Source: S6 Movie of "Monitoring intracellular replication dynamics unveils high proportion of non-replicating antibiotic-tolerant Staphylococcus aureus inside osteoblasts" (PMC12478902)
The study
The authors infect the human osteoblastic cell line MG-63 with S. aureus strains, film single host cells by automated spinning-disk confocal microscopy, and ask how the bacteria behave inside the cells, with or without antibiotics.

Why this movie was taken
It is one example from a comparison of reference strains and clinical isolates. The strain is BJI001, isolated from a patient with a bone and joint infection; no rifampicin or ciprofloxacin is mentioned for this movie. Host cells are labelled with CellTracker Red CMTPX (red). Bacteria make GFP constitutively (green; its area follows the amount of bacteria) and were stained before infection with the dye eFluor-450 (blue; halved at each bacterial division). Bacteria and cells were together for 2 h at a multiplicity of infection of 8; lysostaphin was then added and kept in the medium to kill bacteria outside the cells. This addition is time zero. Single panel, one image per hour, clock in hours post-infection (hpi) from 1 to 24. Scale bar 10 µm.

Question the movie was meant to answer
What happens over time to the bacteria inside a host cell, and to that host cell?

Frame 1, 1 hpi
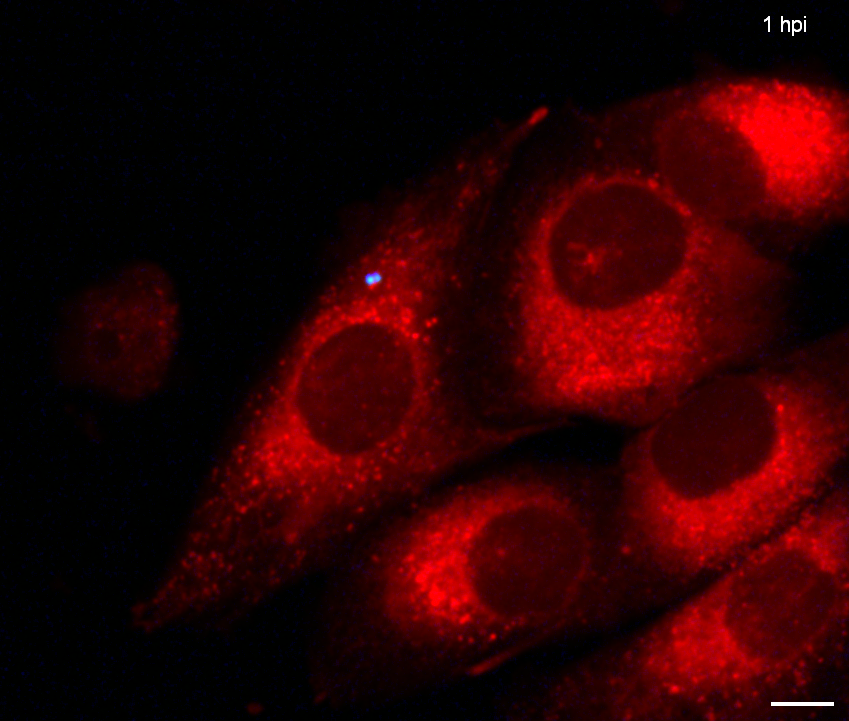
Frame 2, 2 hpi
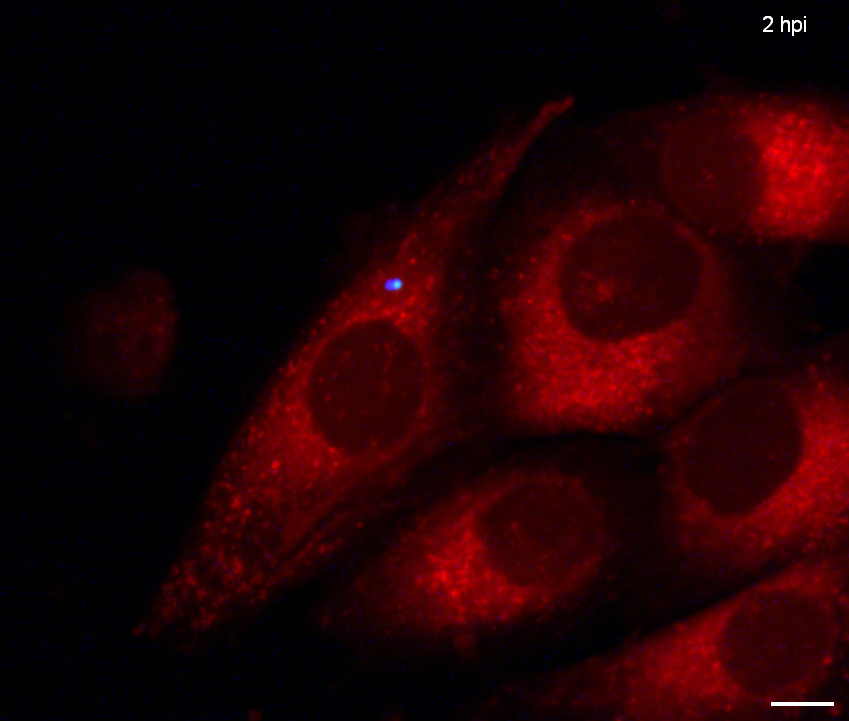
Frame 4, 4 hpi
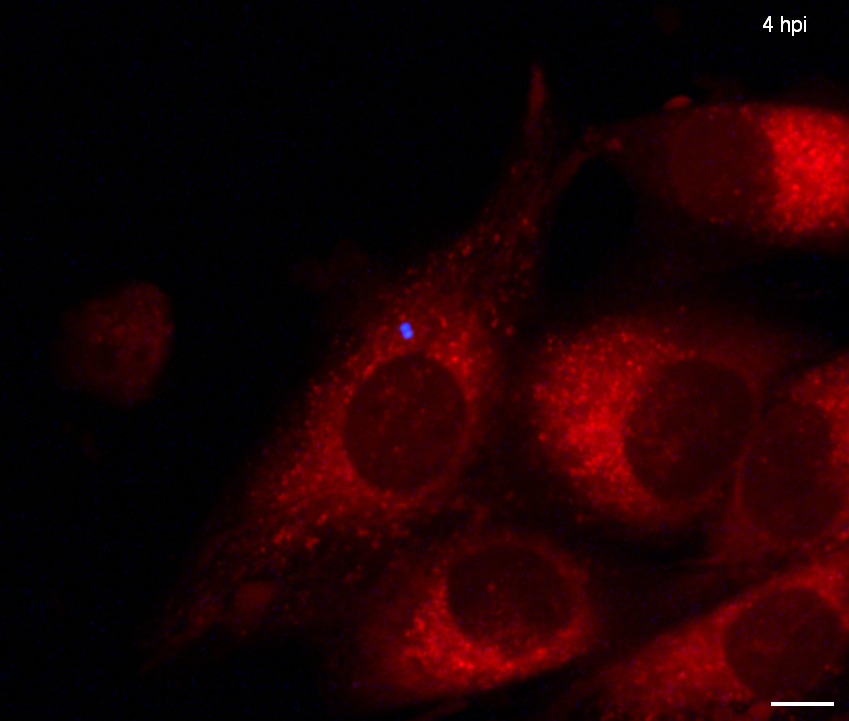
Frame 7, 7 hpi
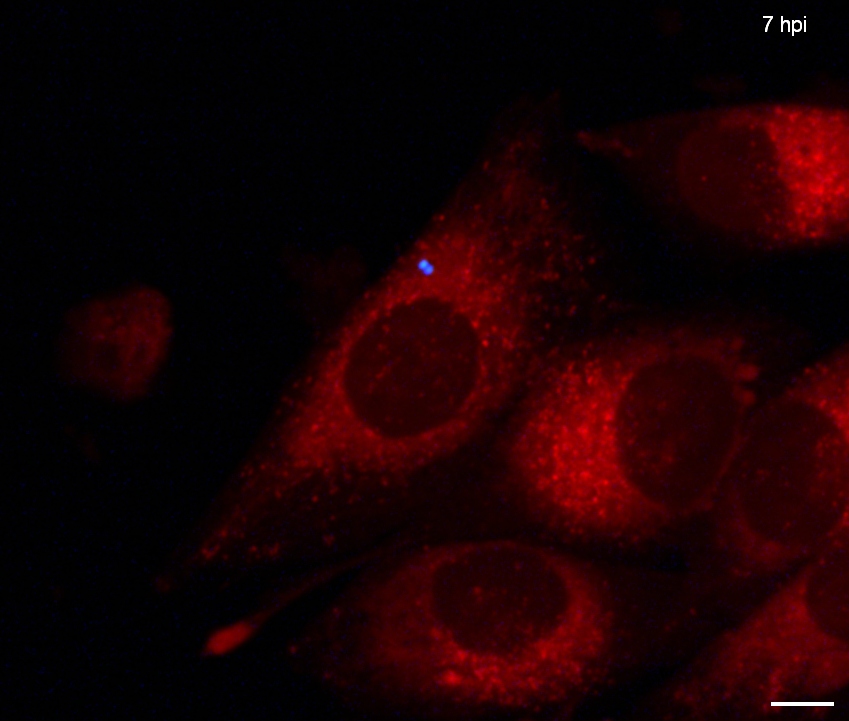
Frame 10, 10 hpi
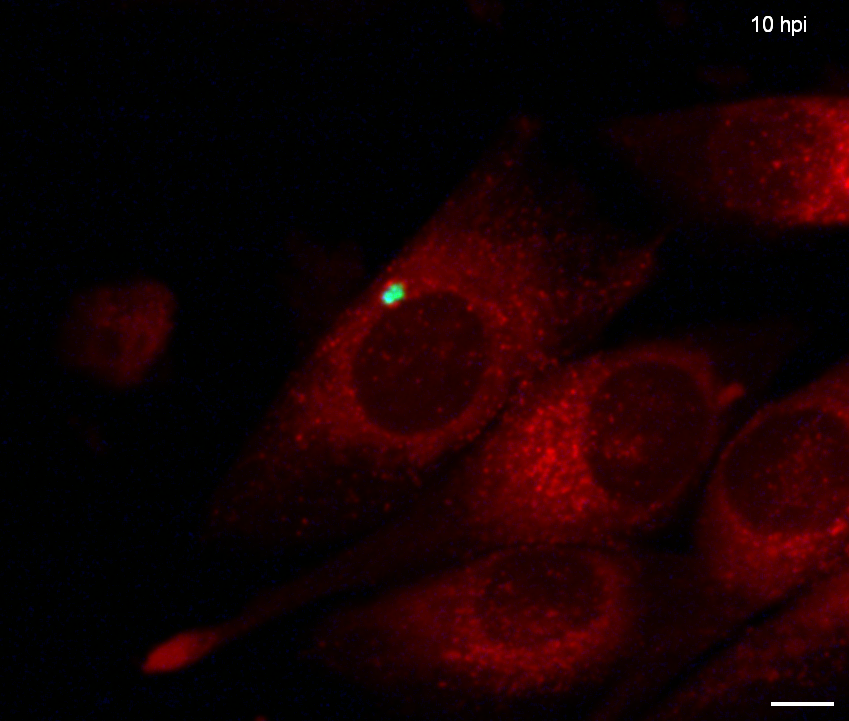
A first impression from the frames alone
GFP falls, plateaus and recovers while eFluor-450 stays strong, then division starts. Frames: GFP drops to about half by 3 hpi, stays flat to 6 hpi, rises from 7 hpi and exceeds its starting level at 9 hpi, with the pair still undivided; a lobed cluster follows at 10 hpi. Knowledge: acid and oxidants can dim GFP, and constitutive expression still depends on bacterial activity. Inference: the GFP curve may report easing of compartment stress, or restart of protein synthesis, hours before division, and so could predict which persisters will resume growth. It also means GFP area may not follow bacterial amount in dormant cells.

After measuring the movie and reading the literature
Bacteria dim, then brighten, before dividing inside cells
In one pair of Staphylococcus cocci inside a bone cell, the green protein signal halved, stayed low for about four hours and rose again at about the time growth restarted, but only 1 of 6 bacteria or clusters followed across three movies brightened straight into fast division, so brightening is not shown to forecast growth.

What is missing comes first. These movies hold no pH, oxidant, translation or vacuole control, no fixed bacteria and no z-stack, so the cause of the GFP change is untested. The forecast of division could be checked and came out against: 1 of 6 bacteria or clusters followed brightened straight into fast division.

The curve itself is there. Two cocci beside the nucleus lose half their GFP between 1 and 3 h (19.3 to 10.2 thousand units), stay level for four frames (CV 2.6%), then rise 1.45-, 2.4- and 3.4-fold at 7, 8 and 9 h before a cluster forms. Green is hardly saturated, and a two-spot fit agrees.

The timing needs narrowing. eFluor looks constant because it is saturated. Fitted around the saturation, it is roughly steady to 7 h and lower at 8 and 9 h, when the spots also widen and separate and one lobe dims. The GFP lead is about one frame, not hours.

Focus is the main artefact. Against it: the level plateau, nearly constant width at 3-5 h, and no covariance of the colours. For it: the cocci are unequal at 2 and 6 h, the 6 h spot is broader, and saturated dye is a weak check. Whole-image red also falls over 1-3 h, so bleaching may add to the drop.

Other movies: the S1 coccus dims and is brighter at 21-25 h without dividing by the end, but its green follows blue area and little recovery is left once that is allowed for. It even nearly doubles in one frame, from 24 to 25 h, while blue area shrinks. One S2 cluster falls and recovers, with broader green while dim and only slow growth. In S7, one coccus brightens 1.7-fold over 5-15 h and seems to lose dye only at 20 h; a second roughly doubles over 9-14 h undivided before its host is lost; a third rises to 12 h, dims, then divides.

The simplest account of this pair is a lag: GFP lost after uptake, not replaced in quiescence, made again as growth restarts. That is inference. The paper plots this cell only as thresholded area, flat to about 8 h, so it does not show the intensity change; nor does the change show that their area count failed. The nearest opened paper already shows fluorescent-protein synthesis without division in intracellular S. aureus, and oxidant loss of GFP is known. What is left as new is one time course in one pair.

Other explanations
(a) Acid or oxidant dimming of GFP, then relief (about 20%; may combine with the above). For: rapid fall with dye kept; oxidant loss of S. aureus GFP with a stable second dye is documented in neutrophils (PMC9900177). Against: GFP ends above its start, which relief alone would not give unless already dimmed at 1 hpi; osteoblasts are not neutrophils. Untested here. (b) Focus or chromatic focal shift (about 15%). For: no z-stack in Methods; blue saturation hides moderate defocus; unequal cocci at 2 and 6 hpi; in S1 GFP follows blue area (rho 0.67; hour-to-hour 0.52); in S2 green is broader while dim (sigma about 3.3 vs 2.4 px). Against: plateau CV 2.6% while the cell moves, GFP sigma 2.84-2.94 at 3-5 hpi, no G-B covariance. (c) Bleaching or exposure/display drift (about 10%). For: whole-image red mean falls 43 to 28 over 1-3 hpi, in step with GFP. Against: GFP then recovers under the same hourly imaging and red does not; red next to the bacteria falls only 104 to 92; green background constant. Bleaching may add to the fall.

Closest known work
Nearest, opened: PMC9600638. S. aureus with photoconvertible mKikumeGR in macrophages recovers green by de novo synthesis in both dividing and non-dividing bacteria. Same: new fluorescent protein in intracellular S. aureus is uncoupled from division. Left as new: only a fall-plateau-rise time course followed in one pair to first division, in an osteoblast, without photoconversion. PMC8865412 (opened): host ROS deepens dormancy, lengthens lag and lowers induced GFP synthesis in persisters; differs in antibiotics, phagocytes and mostly cytometry. PMC7198484 (opened): inducible-GFP dilution, non-dividing yet metabolically active persisters; no pre-division rise in the passages read. PMC9900177 (opened): neutrophil oxidants quench S. aureus GFP while a second dye stays, read as killing; here the dimmed pair later grew. PMC6904277 (abstract only): coated bacteria with long lag and GFP imaging; a lead only.

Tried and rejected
Saturation-corrected single-spot eFluor fits in S1 and S2 were unstable (1851 up to the 20000 ceiling) and discarded, so no true GFP/eFluor ratio is available. S1 late recovery largely disappears after allowing for blue area: residual +3486 at 1-3, -1549 at 13-20, -1039 at 21-25 hpi. S7 blue is close to two-level, so its dye loss is coarse. S7 upper-left track drops to 1600 at 16 hpi with a smaller spot (focus or edge), is uncertain at 20-21 and lost from 22 hpi. S3 spots go in and out of focus and were not scored. S10 not opened (five-movie limit).

